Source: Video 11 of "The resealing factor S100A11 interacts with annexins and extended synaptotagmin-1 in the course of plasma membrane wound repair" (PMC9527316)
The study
The authors use a focused laser to rupture the plasma membrane of single cultured human endothelial cells, film the response, and test what the calcium-binding protein S100A11 and its possible partner proteins do in membrane repair.

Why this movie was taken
It follows two tagged proteins in the same wounded cell. HUVEC (primary human umbilical vein endothelial cells) co-express EGFP-E-Syt1 (left panel, green; extended synaptotagmin-1, an endoplasmic reticulum-anchored tether protein of ER-plasma membrane contact sites) and mApple-S100A11 (right panel, magenta). Both panels show the same field. Cells are in buffer with 2.5 mM calcium. The wound is made at the lateral membrane edge with an 820 nm laser, at a spot about 20 pixels wide; the white triangle marks the wound site. Live confocal imaging, 63x objective, 1.56 s per frame; the printed clock (min:s) runs from -00:02 to 01:14, with wounding at 0. Scale bar 10 µm.

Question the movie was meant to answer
Does the distribution of E-Syt1 or of S100A11 change after a membrane wound, and if so when, where, and how do the two compare?

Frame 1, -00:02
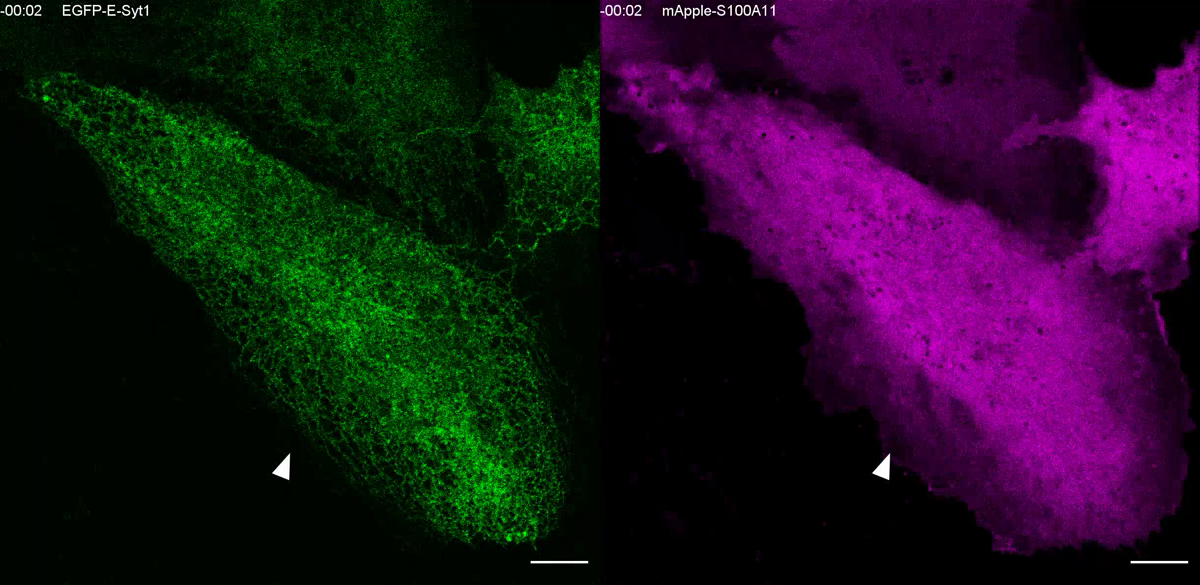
This endothelial cell is intact and at rest, with its two tagged proteins in clearly different compartments. EGFP-E-Syt1 traces the endoplasmic reticulum, a mesh of fine tubules that is dense through the cell body and opens into separate strands toward the margin. mApple-S100A11 fills the cytosol smoothly, leaving small unlabelled spots that are probably vesicles or other organelles that exclude it. Its signal fades in the lamella beside the intended wound, probably because the cytoplasm is thin there. The E-Syt1 network also thins out there and stops short of the cell edge that S100A11 outlines.

Neither protein is concentrated at that edge, as expected if cytosolic calcium is low. From other work, resting cells hold it near 100 nM, against the 2.5 mM in this buffer, so a tear should drive a steep influx. Calcium binding opens a hydrophobic face on S100A11 that docks annexins, which bind membrane lipids. In E-Syt1, calcium acts on C2 domains, promoting ER tethering to the plasma membrane and lipid transfer at the contacts.

The wound therefore asks whether a freely diffusing sensor and an ER-anchored tether both reach the damage, and in what order. Neighbouring cells, also labelled but at different levels, offer an unwounded comparison.

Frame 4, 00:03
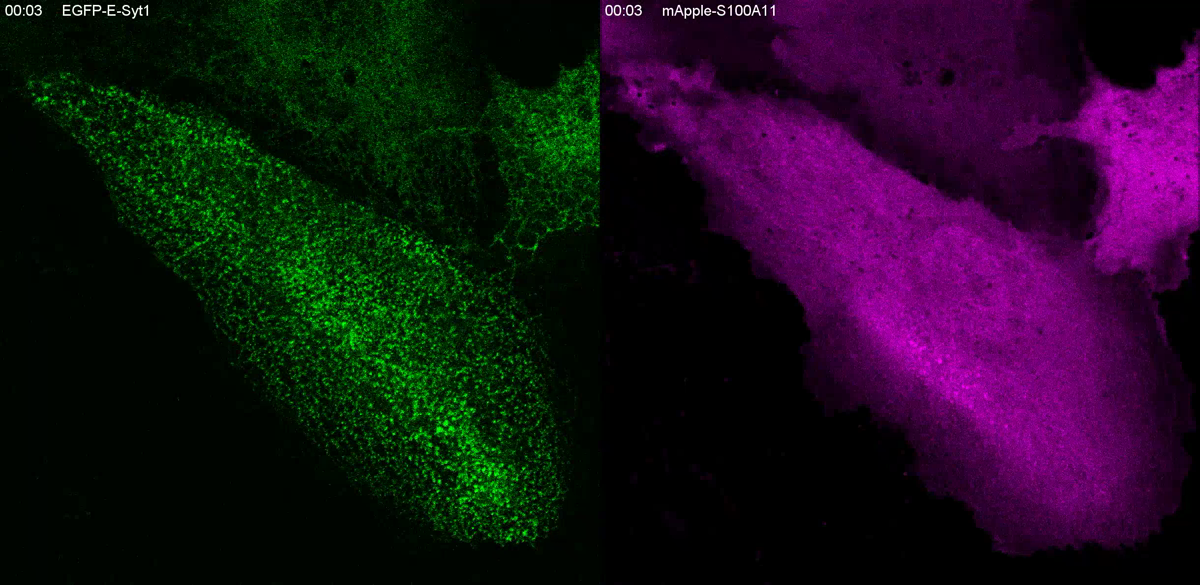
Calcium has probably flooded the wounded cell, and both proteins respond together: E-Syt1 becomes punctate across the whole cell, and S100A11 begins to join those puncta. At 00:00 E-Syt1 still traces a mesh; by 00:01 it is breaking into puncta, which by 00:03 are coarser and reach the far tip, roughly 80 µm away. That reach suggests influx amplified by store release, though calcium is not imaged. The puncta fit E-Syt1 clustering at ER-plasma membrane contacts, but ER fragmentation would look similar.

S100A11's brightest spots form by 00:01 on the wound-facing flank of the cell body, where they tend to coincide with E-Syt1 puncta. Weaker enrichment, a few percent above the surrounding cytosol, appears on E-Syt1 puncta elsewhere in the cell but not in neighbours. The flank's excluded organelles lose contrast, but the spots do not sit where those organelles were, so S100A11 is probably not coating them. Diffuse S100A11 falls elsewhere, by binding or leakage; unwounded neighbours barely change.

The wound itself shows as a lost piece of lamella, about 29 µm², with the edge set back about 5 µm by 00:01. Neither protein concentrates at the new edge, and the response order is unresolved at 1.56 s.

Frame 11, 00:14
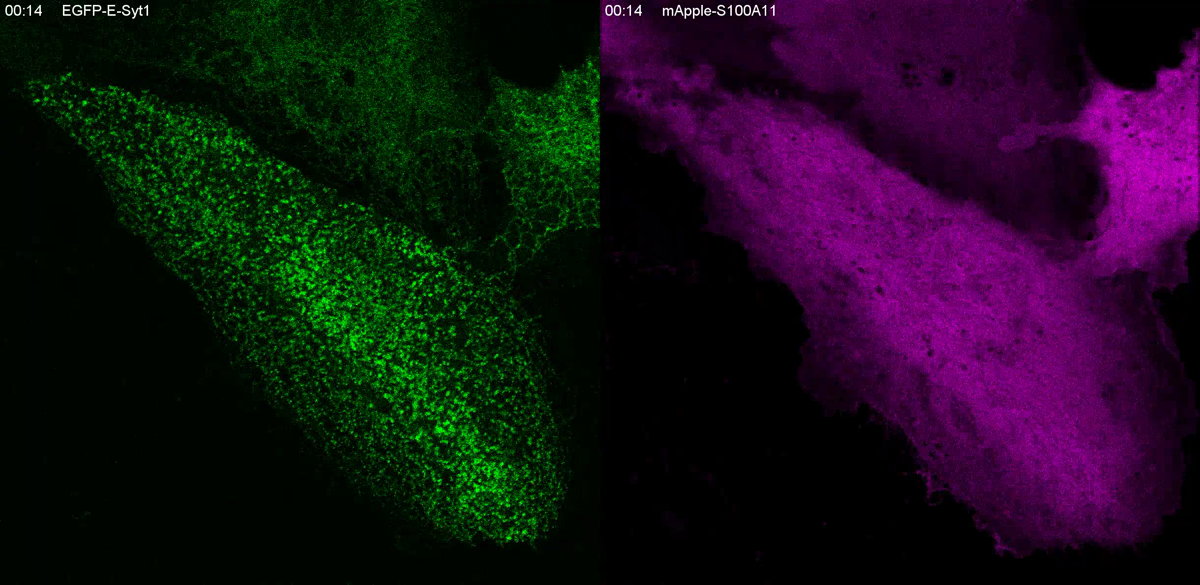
S100A11's response is now reversing while E-Syt1's persists, so the two proteins share puncta only for a time. The bright S100A11 spots on the flank fade by about 00:07, but its weaker enrichment on E-Syt1 puncta lasts longer across the cell, easing on the flank by about 00:12 and elsewhere by about 00:14. E-Syt1 puncta stay almost as sharp throughout, so S100A11 leaves them rather than the puncta dissolving; signal leaking between the two channels would not behave this way. Neighbours keep tubular ER.

As the spots fade, a broad band of S100A11 moves outward from the flank into the thin wound-side lamella, which by about 00:09 holds roughly 40% more than before wounding, then falls again. E-Syt1 does not follow it. This could be S100A11 binding membrane where calcium stays high, or cytoplasm returning to the lamella. The band runs along the flank rather than focusing on the wound.

Unlabelled organelles reappear meanwhile, as expected if calcium is falling and the wound closing, though neither is imaged. The wounded edge stays set back, and from about 00:09 S100A11 outlines fine projections at the lower shoulder of the notch, probably local remodelling. Neither protein forms a distinct, lasting focus at the wound.

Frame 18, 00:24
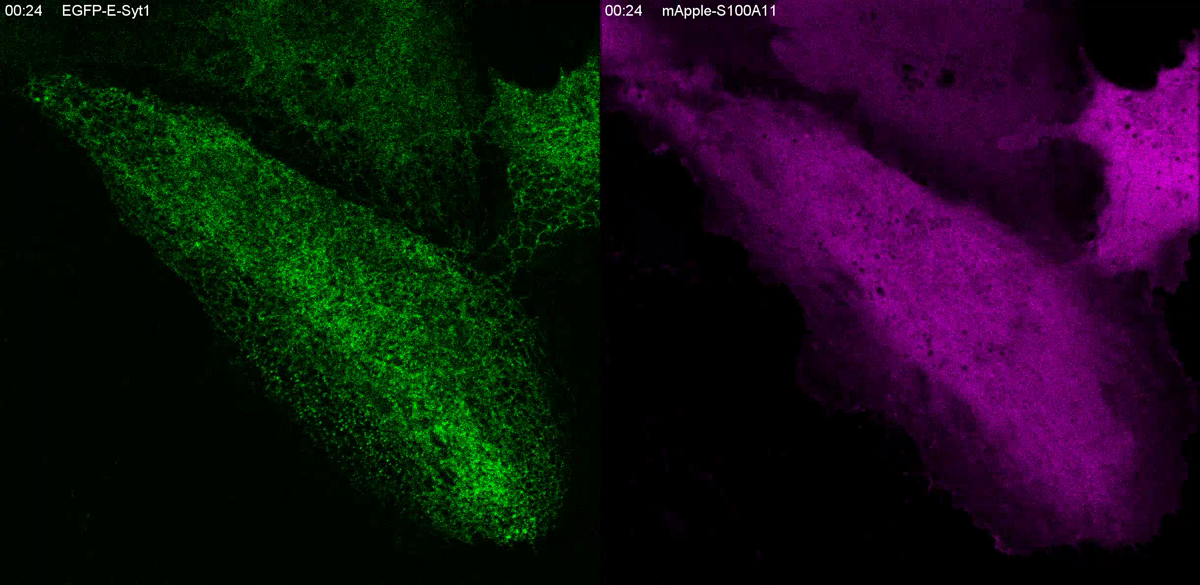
E-Syt1 now reverses as well: its puncta give way to a connected ER mesh, several seconds after S100A11 has left them. The puncta are still prominent at 00:15, begin to soften by 00:17, and by 00:24 fine strands again link across most of the cell. The margin away from the wound regains clear tubules, while the outer wound-facing flank keeps more puncta, perhaps because calcium clears later there. Falling calcium would release E-Syt1 from plasma membrane contacts. Re-fusing ER fragments would look the same, but in neurons fragmented ER took tens of minutes to rejoin (PMC2668765), so recovery within seconds fits released contacts better. The lag behind S100A11 could mean that E-Syt1 responds to lower calcium, or that ER rearrangement is slower.

S100A11 stays diffuse and its excluded organelles remain clear, consistent with resting cytosol. Its signal drains from the whole wound-side lamella to below its pre-wound level while the bright neighbour hardly changes, so local thinning or protein loss is likely, though a focus shift could contribute. The notch in the lamella persists, its edge still about 5 µm behind the original. Neither protein builds up at the wound.

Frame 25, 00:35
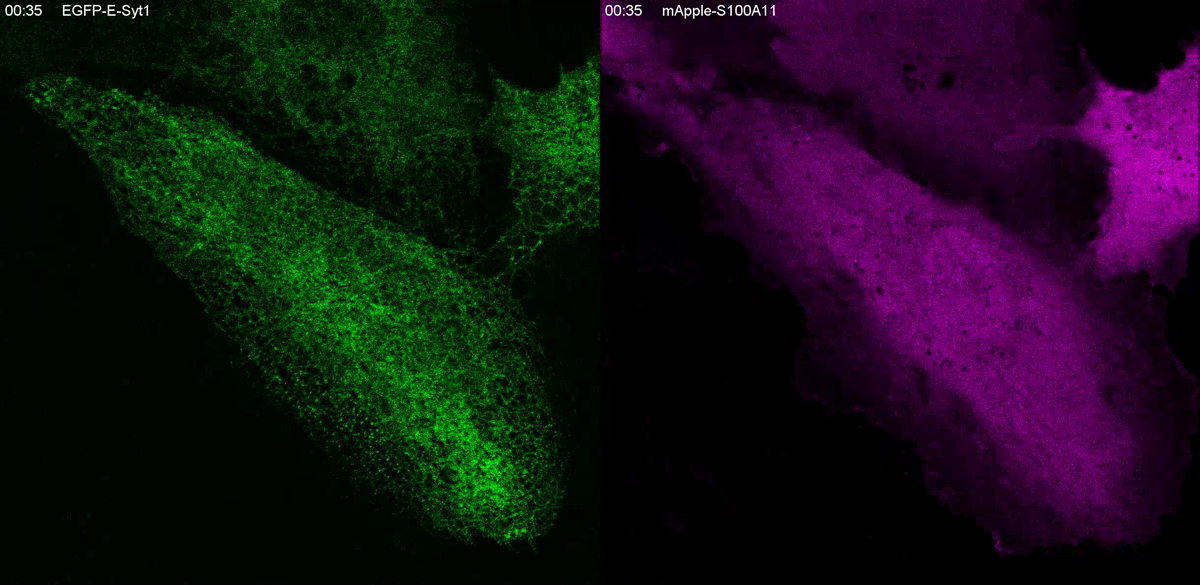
The wounded cell is now settling back toward its resting organisation, and this phase is slow: nothing new is recruited, and the E-Syt1 reversal simply goes further. Through these 11 s, E-Syt1 moves from a mix of strands and puncta to a finer, more even ER mesh. Puncta persist along the outer wound-facing flank; the few bright ones at the cell tips were there before wounding. The early conversion took about 3 s, so recovery is far slower than onset. That would fit gradual calcium clearance or slow ER reconnection, and the movie cannot separate them.

S100A11 remains diffuse and does not return to spots, so there is no sign of a second calcium rise or a reopened wound. Its cytoplasmic signal dims by about 15%, against 3–5% in the neighbours, while E-Syt1 keeps its brightness. Slow loss of protein or cell-shape change would explain the difference; a focus shift or bleaching shared with the neighbours may add to it. A faint oval, probably the nucleus, becomes easier to distinguish, but that alone does not show nuclear import. At the wound, a thin lamella is just starting to creep back into the notch. Neither protein gathers at the edge.

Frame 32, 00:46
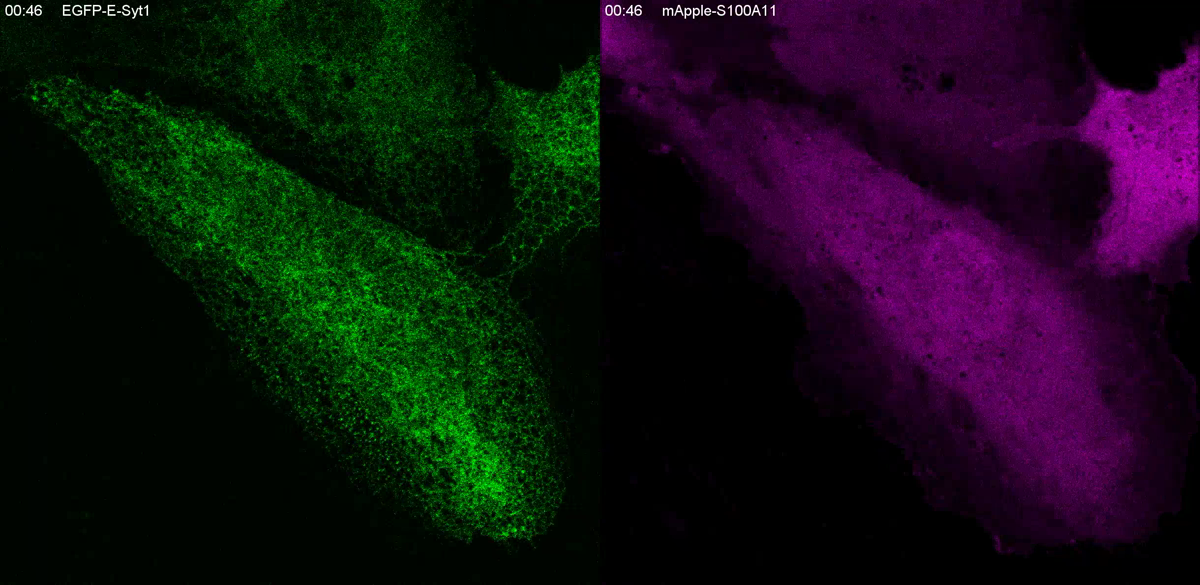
The wounded cell re-extends its damaged margin while neither protein mounts a second response, so the membrane has probably stayed closed, though sealing is not imaged. A thin lamella has advanced into the notch, covering nearly half of the lost area by 00:46. E-Syt1 changes little over these 11 s: the ER remains a fine mesh through the cell body, with residual puncta along the outer wound-facing flank. The fast part of its recovery is therefore over. What remains may be contacts that last after calcium falls, or ER that has yet to reconnect.

S100A11 remains diffuse, and its slow dimming continues, most clearly in the thin wound-side lamella. Meanwhile the nuclear oval becomes distinct and fewer excluded organelles are visible in the cell body. A slight upward focus drift would explain all three together, and the neighbours now dim a little too. It is probably not the whole cause, because the wounded cytoplasm dims about two to three times as much as they do and E-Syt1 does not dim with it; some protein loss or thinning remains likely. Nuclear import is not needed. The advancing edge gathers neither protein.

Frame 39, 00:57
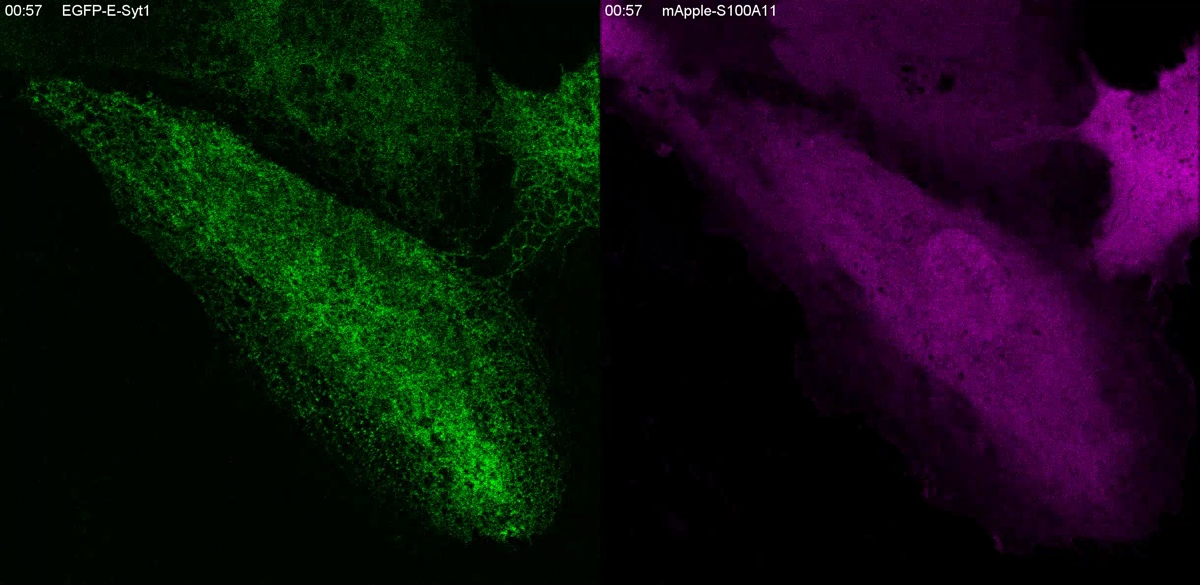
The wounded cell has settled into a nearly steady state, and neither protein mounts a second response. E-Syt1 still marks a connected ER mesh. Individual strands are a little easier to follow along the margin away from the wound, while puncta persist on the outer wound-facing flank. The remaining remodelling is therefore much slower than the recovery between about 00:15 and 00:24. Contacts that outlast the calcium signal, or ER junctions still to be rebuilt, could both account for these puncta.

S100A11 remains diffuse, which argues against a renewed large calcium rise. It dims further in the thin lamella and along the cell's flanks as the nuclear oval sharpens. The neighbours also dim, by about 4–8% over these 11 s against 10–13% in the wounded cytoplasm, so focus drift or bleaching explains part of the change and some protein loss or thinning may explain the rest. The regrown lamella holds about half of the notch but no longer advances. Neither protein accumulates at the wounded edge beyond small ruffle-like glints of S100A11, which other parts of the margin also show.

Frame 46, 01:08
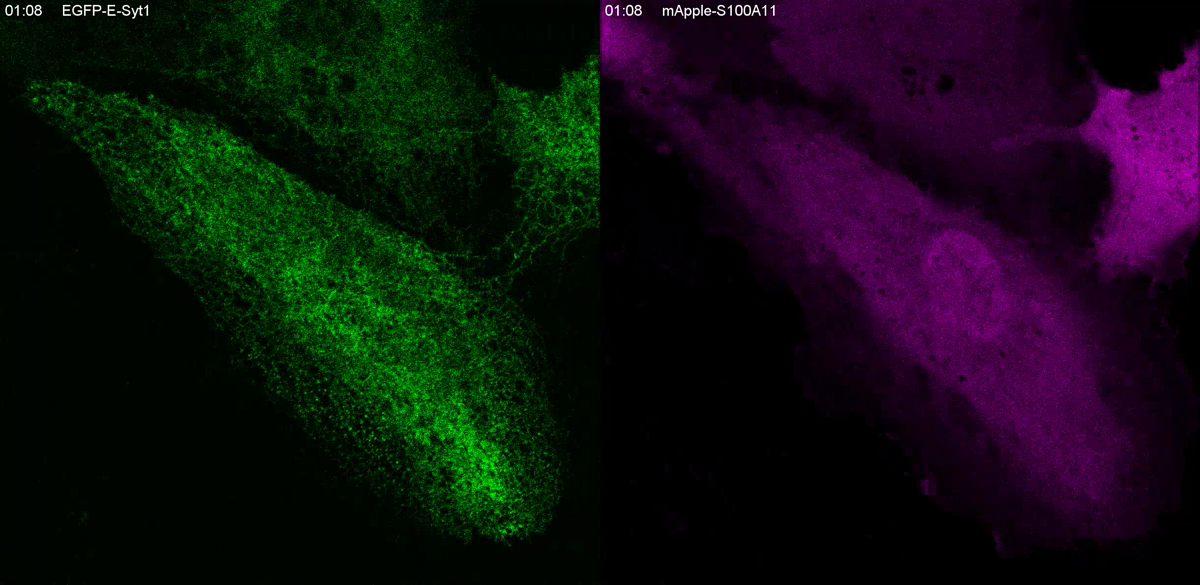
The wounded cell holds its recovered state, and neither protein responds again across the cell, so any calcium still above rest is too low or too local to bring S100A11 back onto internal membranes. E-Syt1 remains in a connected ER mesh, with fine puncta persisting along the outer wound-facing flank. Their persistence about a minute after wounding, long after S100A11 let go, suggests stable contacts or slow ER repair.

S100A11's main gradual change is that the nuclear oval stands out further as the surrounding cytoplasm and thin margins dim. Calcium-driven nuclear entry of S100A11 is known from keratinocytes, so import cannot be excluded. However, the nucleus gains contrast without brightening, and the neighbours now dim almost as fast as the wounded cell. Focus drift, perhaps with bleaching, is therefore the simpler reading for this interval. One small S100A11-rich patch brightens at the lower shoulder of the former notch, nearly 9 µm along the margin from the wound mark, and E-Syt1 shows no matching focus. It is probably a ruffle, since similar patches sit on the margin elsewhere, but local repair-related recruitment is possible.

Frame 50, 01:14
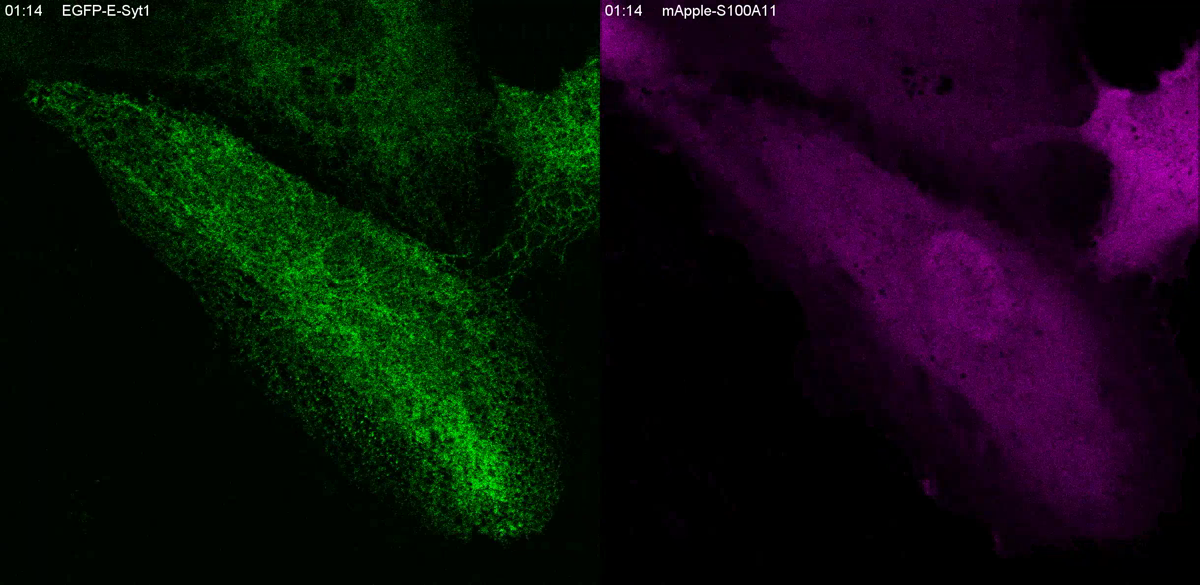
The wounded cell ends the movie in its recovered state, with neither protein mounting a second response over these last 6 s. E-Syt1 still marks a connected ER mesh with fine puncta on the outer wound-facing flank, so ER recovery is nearly complete but not uniform. Longer strands and a faint nuclear outline now show in E-Syt1 too, which supports a small focus shift as S100A11 fades further. The S100A11 patch at the shoulder of the former notch persists, and the notch remains partly refilled.

Over the whole movie, both proteins change within about 1–3 s of wounding, too close together to order. S100A11 forms bright spots on the wound-facing flank and weakly joins E-Syt1 puncta across the cell; the spots fade by 00:07, a band sweeps into the wound-side lamella near 00:09, and the shared puncta lose S100A11 by about 00:14. E-Syt1 puncta revert mainly between 00:15 and 00:24. One calcium pulse read by proteins with different affinities or mobilities could explain this, but calcium and ER-plasma membrane contacts were not imaged. E-Syt1 builds no focus at the wound, so this cell shows brief sharing of puncta rather than stable co-recruitment to the edge.

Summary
A tear in the plasma membrane should let calcium into the cell and so drive both reporters: S100A11, a cytosolic sensor that can bind annexins on membranes, and E-Syt1, an ER-anchored tether with calcium-sensitive C2 domains. Calcium and sealing were not imaged. Before wounding (-00:02), E-Syt1 traces a tubular ER mesh and S100A11 fills the cytosol. By 00:01 the wound has removed about 29 µm² of lamella. By 00:01–00:03, E-Syt1 is punctate out to the far tip, about 80 µm away, and S100A11 forms bright spots on the wound-facing flank and is weakly enriched on E-Syt1 puncta across the cell. The bright spots fade by 00:07, S100A11 then moves out into the wound-side lamella (peak near 00:09), and it leaves the E-Syt1 puncta by about 00:14. The puncta remain prominent at 00:14–00:15 and give way mainly by 00:24 to a connected mesh, with some flank puncta still present at 01:14. Neighbours keep their ER networks. This fits one calcium pulse read by two proteins with different sensitivity, mobility or membrane partners. A thin lamella refills nearly half of the notch by about 00:46. The later S100A11 dimming is partly shared with neighbours (focus drift, bleaching) and partly larger in the wounded cell (probable protein loss or thinning).

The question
Both distributions change, so the movie answers clearly for when and where at the cell scale, but only partly for the wound edge and for mechanism. Onset falls at 00:01–00:03 for both, too close to order at 1.56 s per frame. The two share puncta transiently: S100A11 is a few percent brighter on E-Syt1 puncta from 00:01 to about 00:12, most visibly as flank spots, and then leaves while the puncta persist. Neighbours show no such overlap. E-Syt1's change is cell-wide and longer (00:01 to about 00:24). Neither forms a distinct, lasting focus at the triangle; a small late S100A11 patch beside the notch is probably a ruffle. In companion movies E-Syt1 alone follows a similar course, and S100A11 re-expressed in S100A11-knockout cells does build a bright wound rim until about 00:14, so the weak edge signal here may reflect this cell's thin lamella or its repair.

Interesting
First, E-Syt1's mesh-to-puncta switch is cell-wide and reversible. It could be clustering at ER-plasma membrane contacts or ER fragmentation; I am confident of the change, not its cause. Its speed favours contacts, since fragmented neuronal ER took tens of minutes to rejoin (PMC2668765). An inert luminal ER marker with TIRF, FRAP for ER continuity, and a C2-mutant E-Syt1 would separate these.

Second, S100A11 joins E-Syt1 puncta and leaves them before they dissolve. It may bind plasma membrane beside the contacts through annexins, or depend on E-Syt1 itself; confidence in the overlap is good, in the cause low. E-Syt1 depletion, annexin A1 or A2 depletion, and a calcium-binding mutant of S100A11 would test it.

Third, E-Syt1 puncta last longest on the outer wound-facing flank. Calcium may clear later there, or sparse peripheral ER may reconnect slowly; the pattern is fairly clear, the cause uncertain. Simultaneous calcium imaging, wounds at other sites, and calcium chelation after sealing would distinguish them.

